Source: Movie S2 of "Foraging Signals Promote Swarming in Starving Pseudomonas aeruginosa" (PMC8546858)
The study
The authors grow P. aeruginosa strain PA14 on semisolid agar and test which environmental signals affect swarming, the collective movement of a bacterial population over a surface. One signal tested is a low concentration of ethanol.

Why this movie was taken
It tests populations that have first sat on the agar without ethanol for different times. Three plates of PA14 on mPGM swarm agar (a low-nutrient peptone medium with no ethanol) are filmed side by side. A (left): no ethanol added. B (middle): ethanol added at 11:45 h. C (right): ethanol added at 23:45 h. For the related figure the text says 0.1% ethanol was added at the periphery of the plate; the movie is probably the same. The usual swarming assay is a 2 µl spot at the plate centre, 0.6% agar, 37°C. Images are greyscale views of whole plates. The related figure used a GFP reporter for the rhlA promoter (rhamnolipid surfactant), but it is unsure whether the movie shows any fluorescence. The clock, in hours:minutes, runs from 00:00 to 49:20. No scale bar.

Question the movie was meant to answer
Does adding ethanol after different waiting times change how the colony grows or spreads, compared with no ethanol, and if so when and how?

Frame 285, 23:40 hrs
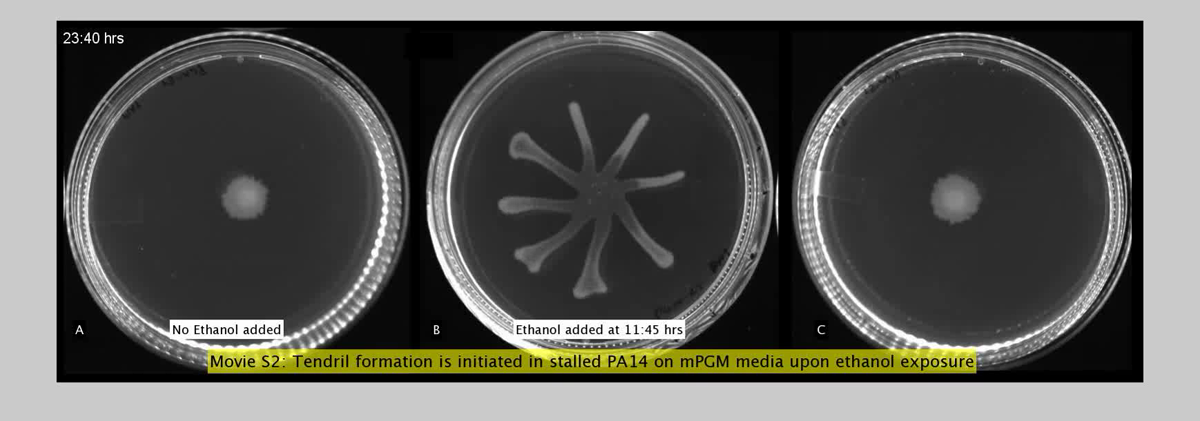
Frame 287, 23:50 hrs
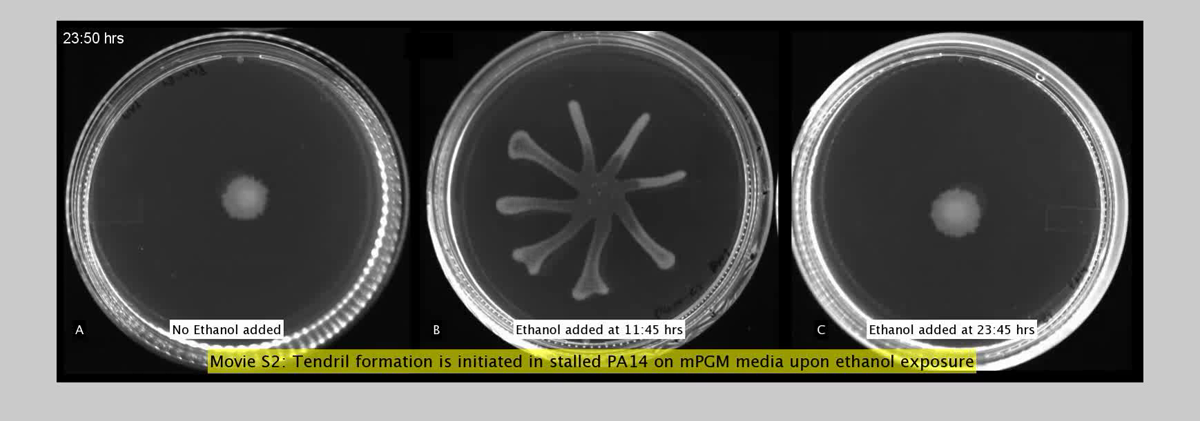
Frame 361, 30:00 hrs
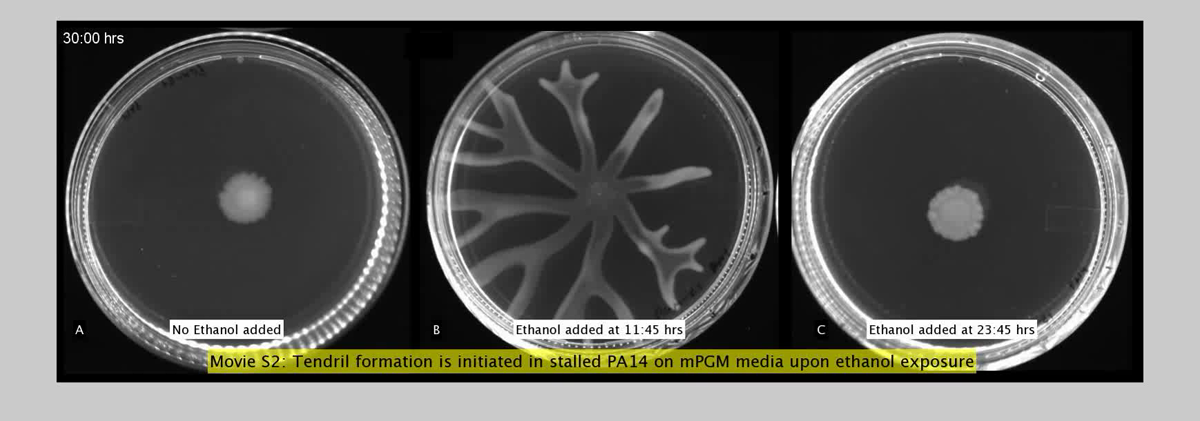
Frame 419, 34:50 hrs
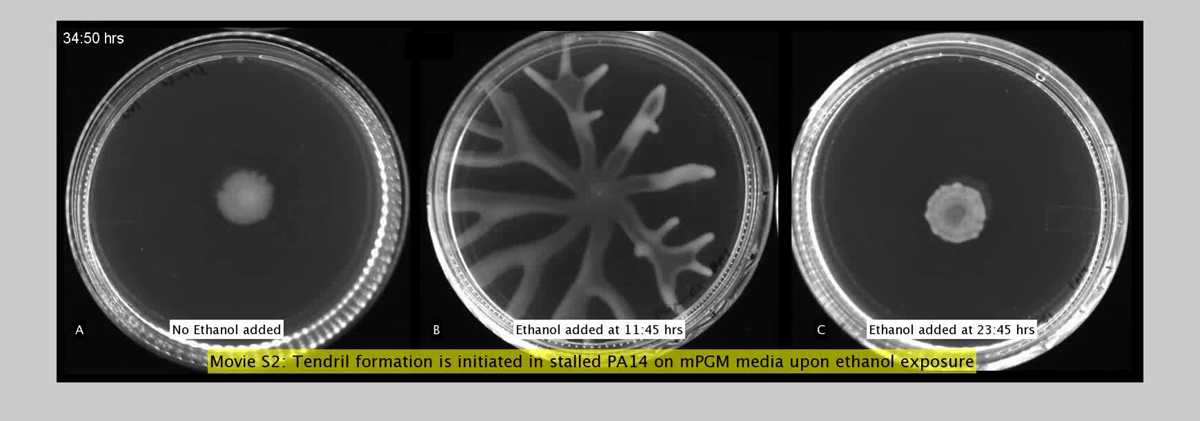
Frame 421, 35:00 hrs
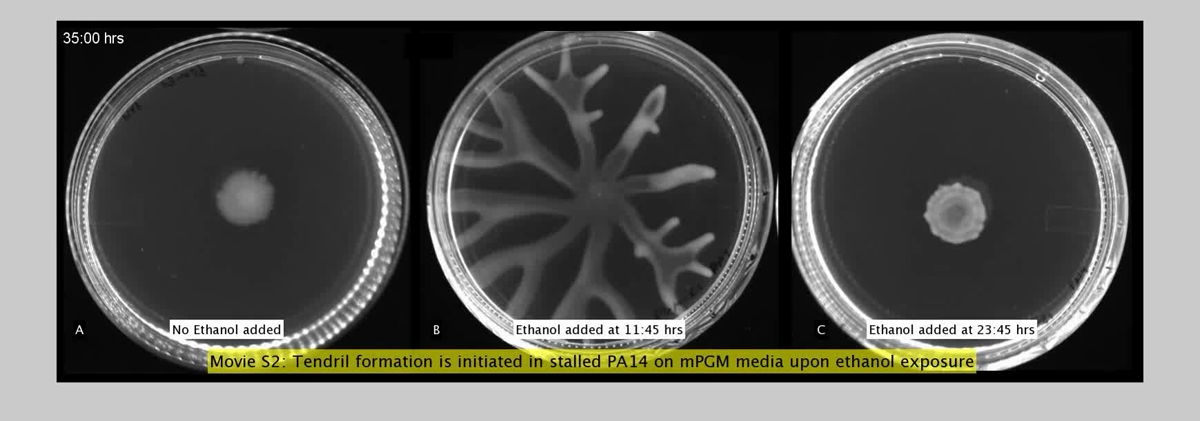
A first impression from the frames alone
The aged colony responds to ethanol within about an hour but takes about 11.5 h to break out. Frames: C's outer zone is brighter than before by 25:20 and nearly matches the centre by 30:00, while A's does not. C's first buds are seen only at about 35:30. In B the first change (core dimming, within 40 min) and budding (about 3 h) lie close together. Inference: sensing, delivery or first use of ethanol is not what waiting impairs. A later step is rate-limiting, such as building surfactant or fluid, remodelling cells, or wetting older agar. The first visible response also differs in kind: B's core dims and C's periphery brightens. The old colony may therefore have to rebuild biomass before it can swarm.

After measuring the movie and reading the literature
Old colony reacts fast but swarms late
On the one plate filmed, a bacterial colony kept a day without ethanol brightened at its edge about 50 minutes after ethanol was added, nearly as soon as a half-day-old colony (40 minutes), yet its centre dimmed and its swarming arms appeared about 9 hours later than in the younger colony.

Three tests this claim needs are missing: a mock-handled colony, replicate old plates, and a measure of cells or surfactant. With one plate per age, what follows describes those plates.

A P. aeruginosa colony left for a day on poor agar and then given ethanol did not sit inert until it swarmed. About 50 minutes after ethanol its edge began to brighten all round, and the brightening spread inwards over hours. Arms appeared at about 35:15, 11.5 h after ethanol. The untreated colony showed neither. Turning the plate caused a small immediate brightness step; the gradual rise starts 45 minutes later and is several times larger.

The first reader's contrast needs correcting. The half-day-old colony also brightened at its edge, after 40 minutes, so the first responses do not differ in kind. The centre differs. In the younger colony it dimmed within the first half hour or so and was half down by about 12:35. In the older one it held for about 8 h, and was half down only at 33:40-34:45. I first thought arms followed dimming on a fixed schedule; changing threshold and zone gives 0.5 to 3.6 h, so I drop that. The order does hold: in 3 of 3 peptone plates with ethanol (B, C, S1A) a bright ring preceded arms, and in 0 of 2 measured no-ethanol plates. A dilute-M9 ethanol plate swarmed without a clear ring, so the ring is not a general requirement.

Slow delivery or a slow first reaction is thus an unlikely reason for this colony's delay, unless the edge change has another cause, such as handling, or swarming needs a higher ethanol dose than brightening. Which late step is slow is untested: surfactant, fluid, cell repair, or older agar. 'Rebuilding biomass' fits the faster gain in summed brightness, but brightness is not biomass, and the authors argue ethanol is a signal and not a carbon source.

The strongest contrary evidence is in the source paper. In Fig. 7A another 24-h colony has long arms 12 h after ethanol and a bright centre, when the filmed colony had barely budded. That figure still shows less spread with age, which the passages read do not discuss. The direction is therefore supported by film and figure; the length of the delay is not.

Later recovery after longer starvation is known in E. coli, and carbon supply gates rhamnolipid genes. What I did not find in print is a prompt edge response separated from a late centre response in an aged colony. Mock additions, replicate ages, and old cells on fresh agar would decide it.

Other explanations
1. Handling, not ethanol, causes the early edge change (lid opened, liquid added, rewetting). For: both treated plates were moved, no mock. Against: rise starts 45 min after the lighting step and lasts hours. 25% for the early change, under 5% for the swarming.
2. Two independent responses: edge brightening (growth or optics on ethanol) and a separate swarm programme. For: about 7-8 h apart in C; S1D swarms without a ring. Against: together in B. If true, early brightening does not show that sensing for swarming is intact. 35%.
3. Dose or threshold: ethanol rises slowly or less was delivered, with a low threshold for the edge and a high one for swarming. For: dose not controlled; the figure's 24-h plate is faster. Against: same stated procedure. 30%.
4. Older agar drier or depleted, edge pinned. For: C makes many short thin arms. Against: does not directly predict late centre dimming. 25%.
5. Ordinary plate-to-plate variation. For: n = 1 per age and the figure disagrees on length. Against: the figure too shows less spread with age (12 > 24 > 36 h). 25% for the size of the delay, lower for its direction.
6. Display or lighting artefact: under 3%; background stays 44-46 while the rim rises.
These overlap and need not sum to 100%.

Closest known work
Nearest: PMC8546858 (opened in passages; source): same plates; reports that 12-36 h colonies respond and shows less spread with age. Left as new: order and timing of stages within the response.
PMC8858994 (opened in passages): starved E. coli, delayed regrowth becomes commoner with time in stationary phase, from cell damage and not medium. Same: older, later. Differs: single-cell growth, no prompt first stage, no swarming.
PMC4477906 (opened in passages): rhlAB expression needs carbon beyond growth needs and stops under carbon starvation. A candidate late step; no ethanol or aged colonies.
PMC10327653, PMC10540860 (opened in passages): tendrils and surfactant advance together; fluid influx models. No aged colonies.
PMC4207824 (abstract only): ethanol raises c-di-GMP in P. aeruginosa; not tested here.

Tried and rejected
Age-independent 2.7 h schedule from centre dimming to buds: withdrawn, it depends on threshold and zone. Interval from rim exceeding centre to buds is about 2.2, 2.1-2.6 and 1.9 h in B, C and S1A, but this was picked after the fact and is not claimed. B centre falling 'within 15 min': narrowed, since the first frames carry the lighting step. Difference in kind between B and C: rejected. Lighting as cause of the edge rise: rejected. C rim against the pre-handling baseline fires at 287 (lighting step); not used. A check returned nothing; repeated in a check. rhlR region in a check caught the plate edge; not used, so whether a non-swarming mutant brightens on ethanol remains untested. B reach after 16 h and solidity onset failed; not used. A after 28 h drifts with its background, so A against C intensity is relied on mainly before then.

